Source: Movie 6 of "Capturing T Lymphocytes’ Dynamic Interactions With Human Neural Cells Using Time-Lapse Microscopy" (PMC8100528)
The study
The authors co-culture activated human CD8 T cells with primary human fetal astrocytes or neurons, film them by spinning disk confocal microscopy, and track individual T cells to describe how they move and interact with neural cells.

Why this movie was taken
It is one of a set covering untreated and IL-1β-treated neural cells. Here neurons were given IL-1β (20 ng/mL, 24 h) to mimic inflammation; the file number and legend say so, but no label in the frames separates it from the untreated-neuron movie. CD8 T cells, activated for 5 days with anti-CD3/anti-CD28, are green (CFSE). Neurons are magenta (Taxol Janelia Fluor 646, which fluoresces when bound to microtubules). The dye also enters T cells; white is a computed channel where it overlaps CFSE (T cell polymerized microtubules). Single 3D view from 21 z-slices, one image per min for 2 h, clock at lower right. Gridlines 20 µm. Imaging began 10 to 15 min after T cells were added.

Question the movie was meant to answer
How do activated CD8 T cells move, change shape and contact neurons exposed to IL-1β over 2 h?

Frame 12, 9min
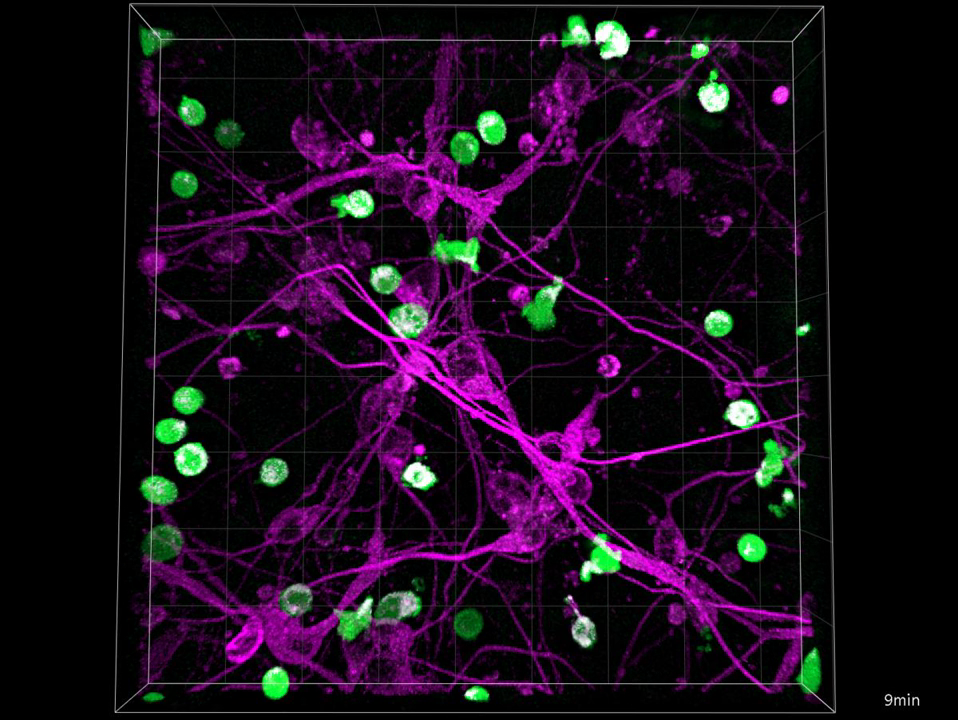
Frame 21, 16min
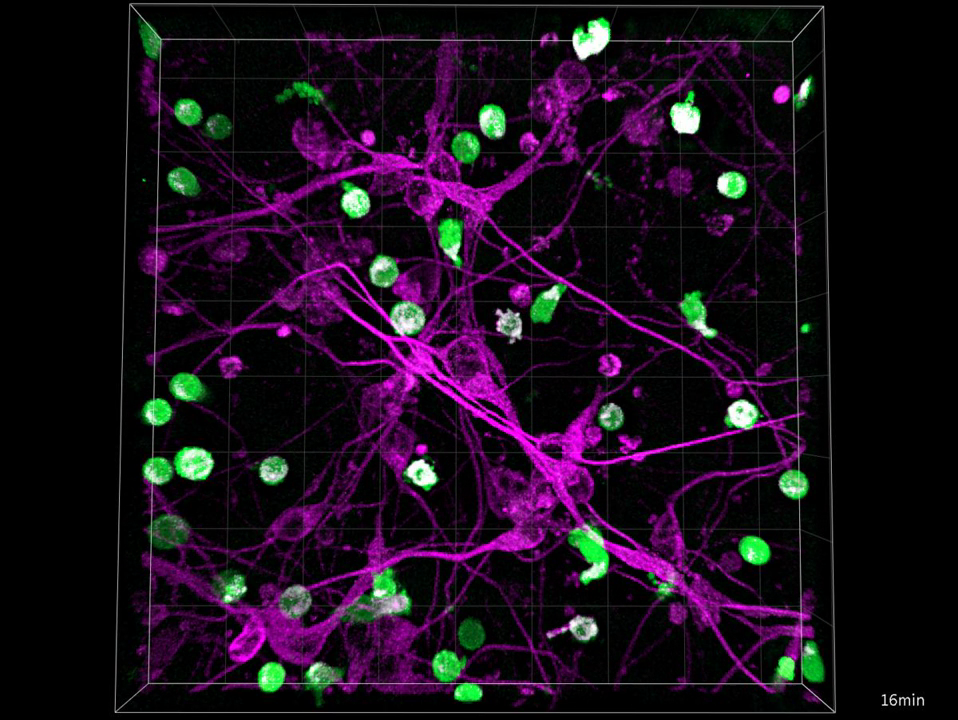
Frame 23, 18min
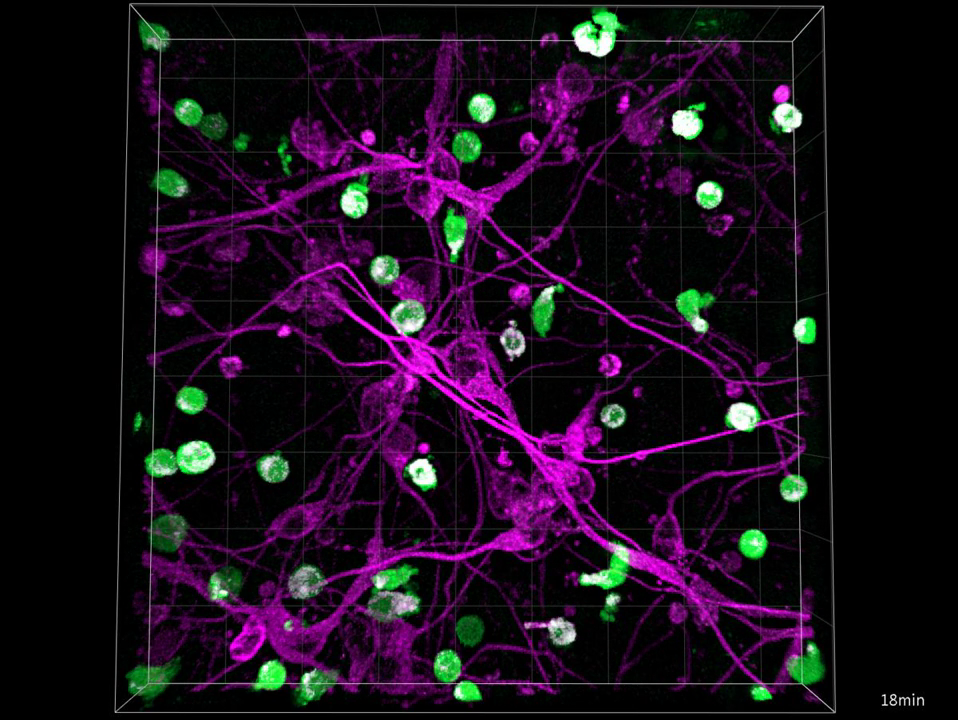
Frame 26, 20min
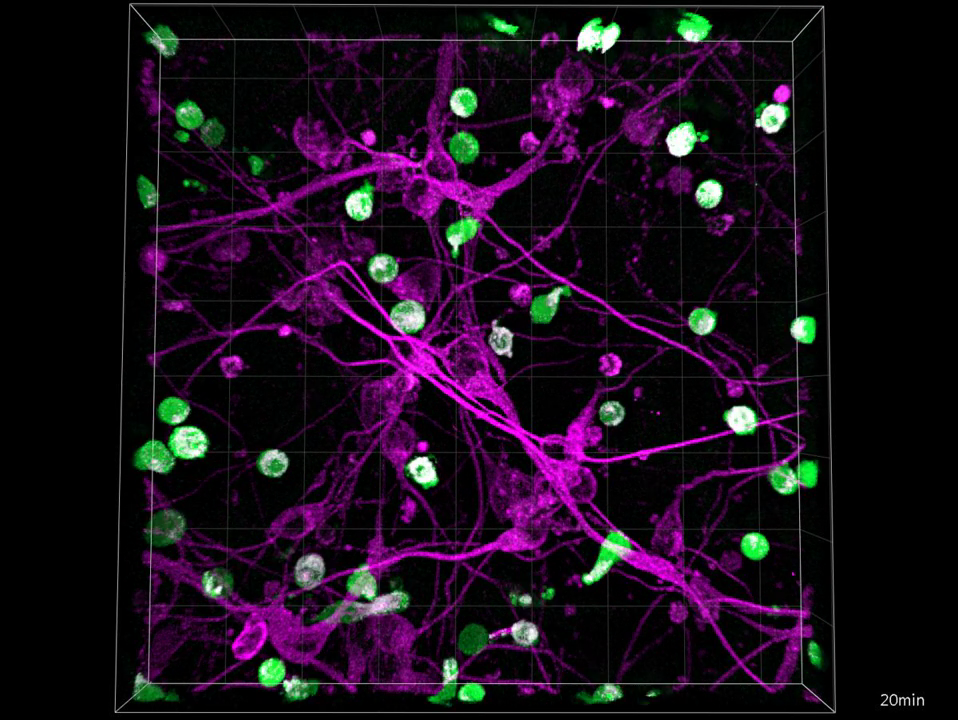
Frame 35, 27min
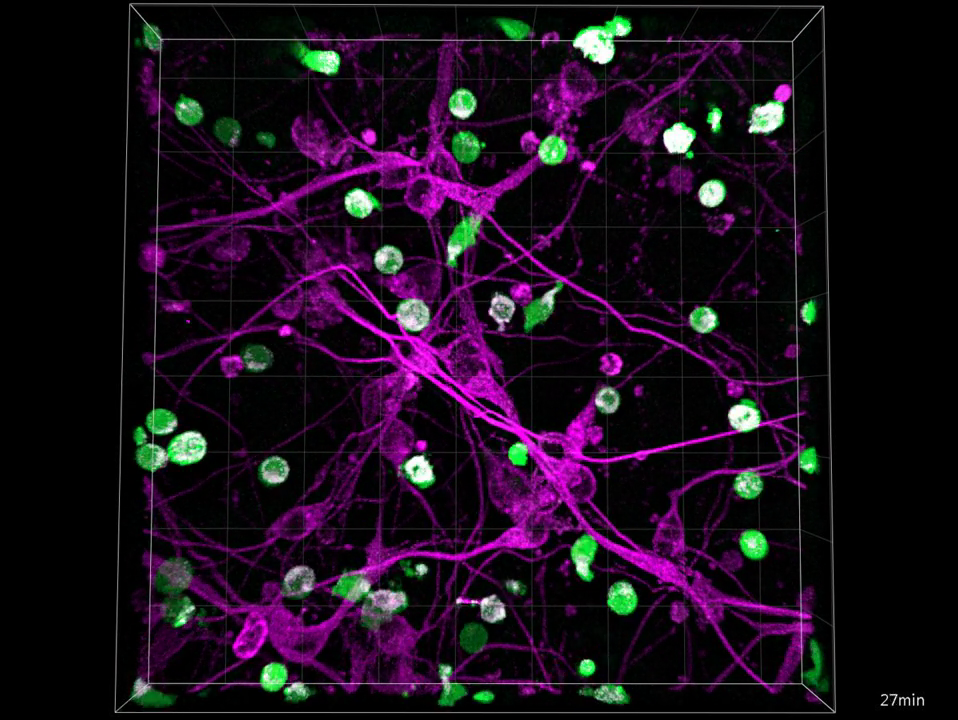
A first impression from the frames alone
A microtubule-rich T cell rear stays on one neurite for over 100 min while the front is repeatedly lost and rebuilt. Seen: the tail stays nearly fixed from about 9 to 120 min while the front sweeps, compacts, re-extends and even lies on the opposite side. The T cell on the neurite bundle and one near the field edge do the same for long periods. Known: a uropod normally trails and is released during migration. Inference: the rear may be a durable adhesion and not a passive tail, letting a T cell survey a neuron locally without arresting at a front synapse. It could serve as a pause state distinct from crawling and from a stable synapse.

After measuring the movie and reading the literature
T cell tail stays put while body swings
One immune cell keeps its tail within about 3 micrometres of the same spot by a nerve fibre for nearly two hours while its body swings around it; the authors already describe this behaviour, call it 'dancing' and count it on neurons.

What holds the tail could not be tested: that needs raw z-stacks and adhesion blocking, and only rendered projections exist. What can be judged is the movement, and it is real and already described.

A crawling T cell normally drags its narrow rear, the uropod, behind it. Here one CD8 T cell among IL-1β-treated neurons keeps that rear by one spot on a neurite while its body moves around it. Viewing every distinct image shows one cell throughout. Its tail tip deviates a median of 1.3 µm from its usual place and its front 7.1 µm. Part of that contrast reflects the body changing side; within the first and last thirds it is two- to three-fold. Two badly segmented images inflate the early tail spread, and during compaction the tail estimate jumps in five more. The front compacts and re-extends 5 to 10 times, depending on thresholds.

A second cell does the same for about 75 minutes, then rounds up, while another elongated cell has no fixed tail. So two of two tracked cells show it; the third the first reader named was not tracked, and only one passes 100 minutes.

One cell in Movie 3, with untreated astrocytes and no Taxol dye, is likewise held by its tail, deviating 1.5 µm against 4.0 µm for its front, then re-attaches nearby. Neither dye nor IL-1β is therefore required, though either might lengthen the stay. I found no clean example on untreated neurons in Movie 5, but the authors plot some.

The paper calls these cells 'dancing': a uropod attached at 'a very focal point' with the body oscillating around it. Figure 3 and Movie 8 show them on astrocytes, and Supplementary Figure 2C counts them on neurons. The discussion proposes a non-classical kinapse, close to the first reader's state between crawling and synapse. Cells 'anchored around a fixed point' are also described in inflamed meninges. A microtubule-rich rear is ordinary (abstracts), and white rises across the field.

Adhesion is the likelier cause by inference, since the body pivots freely and the Movie 3 cell let go. Human effector T cells have rear-biased VLA-4 adhesiveness. A tail trapped under the neurite is not excluded. A synapse-like contact fits less well because the front keeps protruding. Surveying is untested.

Only the time at one anchor goes beyond what I found in the paper. It rests on one cell, and Figure 4C already plots dancing tracks lasting up to about two hours.

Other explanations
1. Tail caught under or between neurites (about 20-25%). For: the anchor lies beside a neurite and neurons leave gaps. Against: Movie 8 tails sit on astrocytes and the Movie 3 cell released. Not excluded; needs z-stacks.
2. Synapse with the microtubule-organising centre turned to the neurite, so the 'rear' is a contact face (about 10-15%, can coexist with adhesion). For: PMC9960285 reports MTOCs at contacted neurites during a pause of about 20 min. Against: narrow tip with the white zone behind it, and a front that keeps protruding. No MTOC marker here.
3. Taxol stabilising the rear. Not required: one Movie 3 cell does it without Taxol dye. It could still lengthen the stay here; not testable.
4. IL-1β. Not required: Movie 3 is untreated and dancing is plotted on untreated neurons. An effect on duration is untested. 
5. Several cells in succession: rejected for the central cell.
6. Drift or segmentation: cannot make the contrast, since tail and front come from one mask; two bad masks were found and do not change it.

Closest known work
Nearest, opened: PMC8100528 (source). Same behaviour, named, filmed and counted, on neurons too. Left as new: only the time one cell spends at one anchor, which I did not find stated.
PMC6813462 (passages opened): CD4 Th1/Th17 cells in inflamed spinal meninges, stationary cells 'anchored around a fixed point'; no uropod detail.
PMC9960285 (part opened): CD8 cells stop on neurites, one for about 20 min, with MTOC at the contact; no fixed-tail pivot.
PMC8058417 (passages opened): human effector T cells, VLA-4 adhesiveness biased to rear, LFA-1 to front; possible mechanism, no neural cells.
Source's ref 11 (rat EAE slices): not opened, known only through the source's discussion.
PMC2808253 and PMC3826749 (abstracts only): microtubules support the uropod and the MTOC localises there, so a microtubule-rich rear is ordinary.

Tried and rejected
A fixed-point occupancy screen over four movies recovered both known cells but also round cells, dying cells and touching neighbours, so no rates were taken. The first 'nearest pixel to anchor' tail measure was biased by construction and was replaced by the extreme point along the green-to-white axis. The central cell before capture gave tail 4.68 µm (p90 18.91) vs front 7.34, but 6 images are too few to lean on. The nine-cycle figure in my first draft is threshold-dependent and now reads 5-10. Whitening of the tail was rejected as cell-specific. Searches did not find ref 11. No IL-1β comparison: one field per condition.

